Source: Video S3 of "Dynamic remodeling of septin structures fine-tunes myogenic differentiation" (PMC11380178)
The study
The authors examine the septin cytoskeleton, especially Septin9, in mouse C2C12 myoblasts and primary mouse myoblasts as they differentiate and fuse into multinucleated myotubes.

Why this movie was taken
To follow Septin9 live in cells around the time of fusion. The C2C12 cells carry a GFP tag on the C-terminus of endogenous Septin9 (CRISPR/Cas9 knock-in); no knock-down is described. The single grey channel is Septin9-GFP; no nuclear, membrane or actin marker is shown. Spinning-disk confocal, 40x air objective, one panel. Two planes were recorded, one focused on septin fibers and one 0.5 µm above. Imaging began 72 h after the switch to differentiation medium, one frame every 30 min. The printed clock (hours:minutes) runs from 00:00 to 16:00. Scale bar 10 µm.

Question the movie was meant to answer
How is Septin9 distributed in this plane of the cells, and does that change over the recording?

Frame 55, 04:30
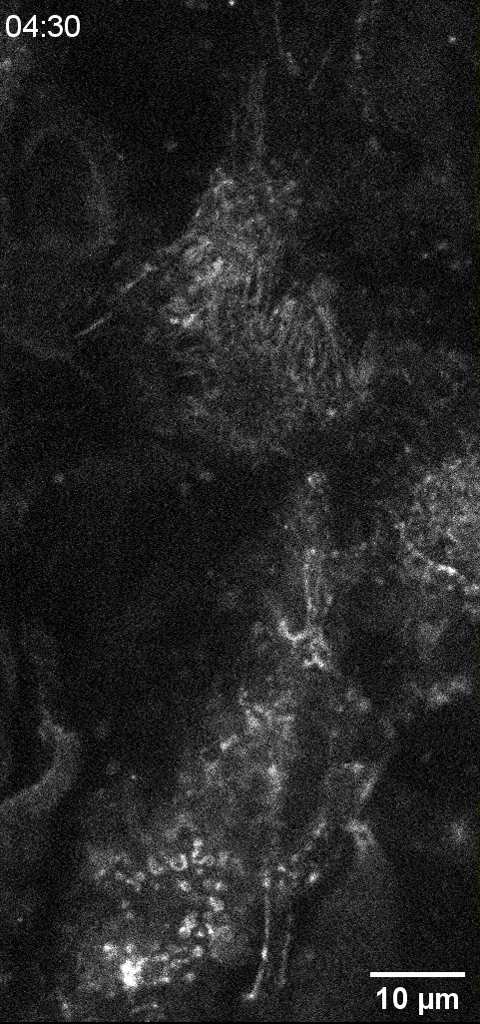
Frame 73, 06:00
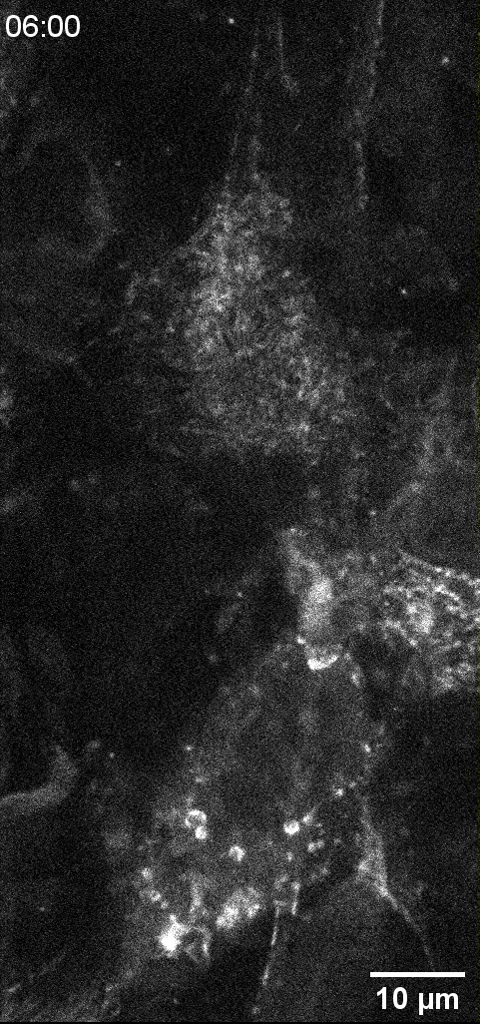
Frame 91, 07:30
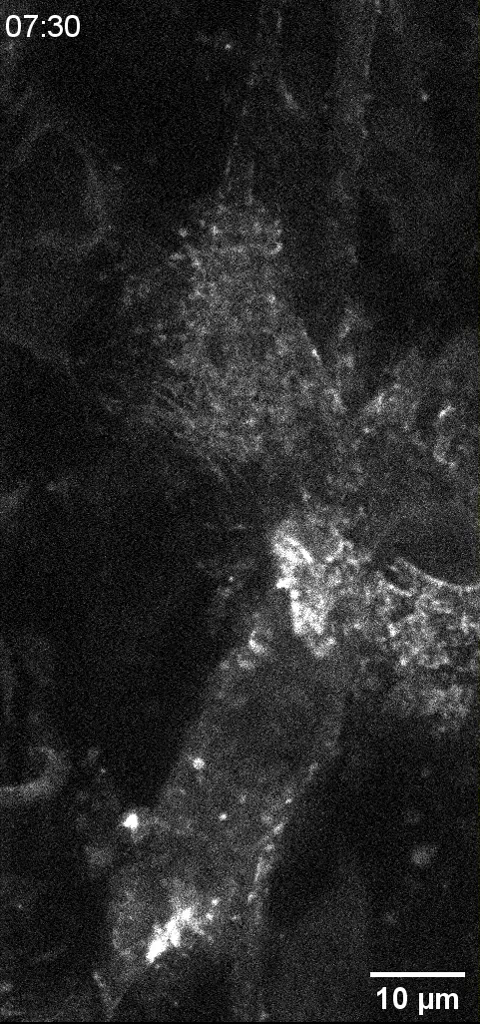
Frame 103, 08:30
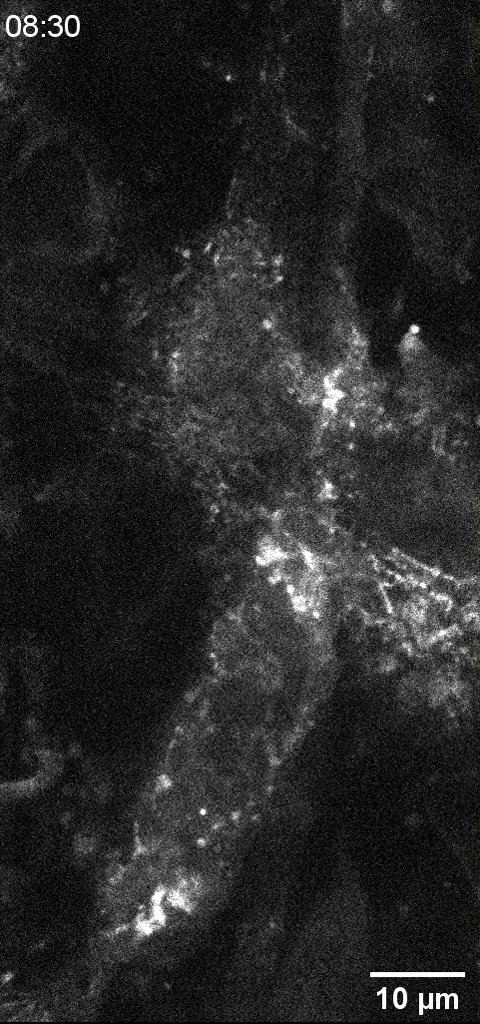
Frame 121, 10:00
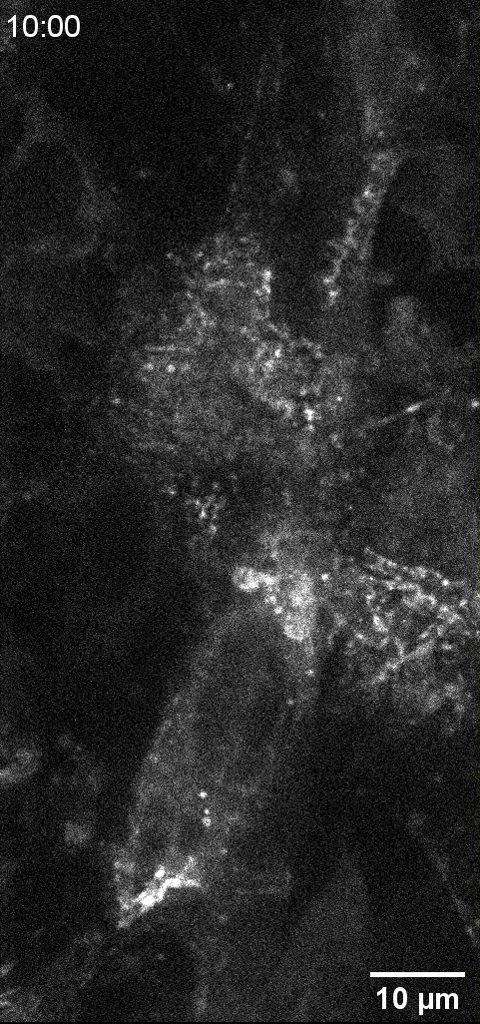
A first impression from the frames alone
A U-shaped septin cap lasts over 11 h and may be the blunt end of a docked but unfused cell. Seen: branched strands at 04:30 condense into a U at 05:00 that closes the lower end of a brighter process. The cap then remains, in changing form, until 16:00 with a sharp edge against the dim body, and a dark gap lies between cap and body around 11:00-12:00. Most other structures here turn over in about an hour. The notes favour a narrow neck of the same cell because the basal view looks continuous. Inference: the convex U, the step in diffuse signal and the gap also fit a second cell's tip pressed onto the body without fusing, or a septin barrier at a neck. Either would contrast with the lower arc, which vanished with probable fusion.

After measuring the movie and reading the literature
Septin patch at a myotube neck: no unfused end
A bright septin patch at a young muscle cell's neck looks like a closed end in one optical slice, but in the slice 0.5 µm lower the cell's signal runs on past it at all 17 late time points, so a separated, blunt-ended cell is unlikely, although tightly pressed or overlapping membranes cannot be ruled out.

No test here shows whether the membranes at this site fused. The film has one septin channel, two planes and one cap. What follows concerns only that cap.

As two muscle precursor cells merge at the bottom of the field, the merged body grows upward and meets a narrow process rich in Septin9. In the middle plane the meeting point looks like a wall: strands at 04:30 become a U at 05:00, bright septin stays there at 24 of 24 time points until 16:00, and a dark band separates it from the body at 11:00-12:00. The first reader asked whether this is the blunt end of a docked, unfused cell.

The septin is real, but 'one U for 11 h' is too strong. The U is distinct for about 2 h, then joins the column above it and becomes a patch and later a bar. Its pattern decays at about the rate of the other septin structures, so it is not clearly unusual in its persistence.

The companion movie, 0.5 µm lower, is the main evidence. From 08:00 the body runs beneath the cap and beyond it. The diffuse signal along that path never falls below 57 at 17 of 17 time points, whereas at the known contact between the two lower cells before fusion it falls to 25-47 at 8 of 8. So the lower plane has no gap like that of an unfused contact.

Several results limit this. The control contact has a real dark gap, so membranes pressed tightly together, or a cell lying over the myotube, would pass the test. A first, wider corridor missed the control at 00:00, and the narrower one was chosen afterwards. The margin is thin after 12:00. The middle plane does not discriminate: its floor overlaps that of the control. Before 07:00 the neck is not settled, and above/below boxes at 12:00-13:00 disagreed, apparently because they left the body. The two planes also share axial blur.

I infer that the patch is cortical septin at the neck, or a lobe of the right-hand cell over it; from 06:00 it is joined more brightly to that cell than to the body at 21 of 21 time points, but at 04:30 and 05:00 the reverse holds. A resting or tightly docked tip keeps about 20%. A barrier is untested.

Figure 5A shows the patch and draws one myotube past it, the text does not mention it, and Figure S6 shows similar membrane-associated patches. Figures 4 and S7 show no such neck. The finding is ordinary in kind; a membrane marker with full z-stacks could settle the brief U.

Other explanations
1. Separate cell tip pressed onto or lying over the body without fusing: about 20%. For: convex U at 05:00-06:00; sharp middle-plane edge; a septin-rich process is present in the basal plane from 00:00, before the body reaches it. Against: no basal gap at 17 of 17 time points. Not excluded if it overlaps or is tightly apposed.
2. Septin barrier at a neck: about 5%. For: septins can restrict membrane proteins at necks. Against: a step in Septin9-GFP says nothing about diffusion; spine-neck Septin7 restricts membrane proteins, not soluble ones. Untested here.
3. Brief contact at 04:30-06:00 that opened and left septin behind: about 5%. For: U is brief and later basal signal is continuous. Against: no mixing marker.
4. Drift, saturation or repeated frames as the whole cause: under 2%. Height of the cells relative to the plane does matter.

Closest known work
Nearest: PMC11380178 (source, opened): same cell and movie; Fig. 5A shows the patch within one outlined myotube and Fig. S6 shows membrane-associated Septin9 patches. Left as new: only the time course of one neck patch and its comparison between planes.
PMC10281262 (opened, passages): human septin octamers sense micrometre curvature; septins at cell bridges and bases of protrusions. Same: septin at curved necks. Differs: in vitro, no myotubes.
PMC4262254 (opened, passages): Septin7 at spine necks slows membrane proteins, not soluble ones. Differs: neurons, diffusion measured.
PMC10378681 (opened, passages): Septin7 in projections of migrating C2C12 cells. Differs: no fusion neck.
PMC9355566 (opened, passages): Septin7 loss impairs C2C12 fusion. Differs: no live septin at a fusion contact in the passages read.
Searches returned no report of a lasting septin cap at an unfused myoblast contact; absence in these searches is not proof.

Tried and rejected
Threshold tracking of the cap: merges with the right-hand cell from 06:00. Window correlation: coarse only. Connectivity thresholds: suggestive, limited by the dim body. Above/below boxes: similar at 2 of 2 usable time points; later boxes left the body and disagree. First corridor test: 90 px wide, could include the neighbour, and missed the control at 00:00; replaced by narrower corridors after seeing that failure, so a check was not a blind test. My earlier statement that the diffuse level shows continuity across the neck is narrowed to 'no basal gap'.

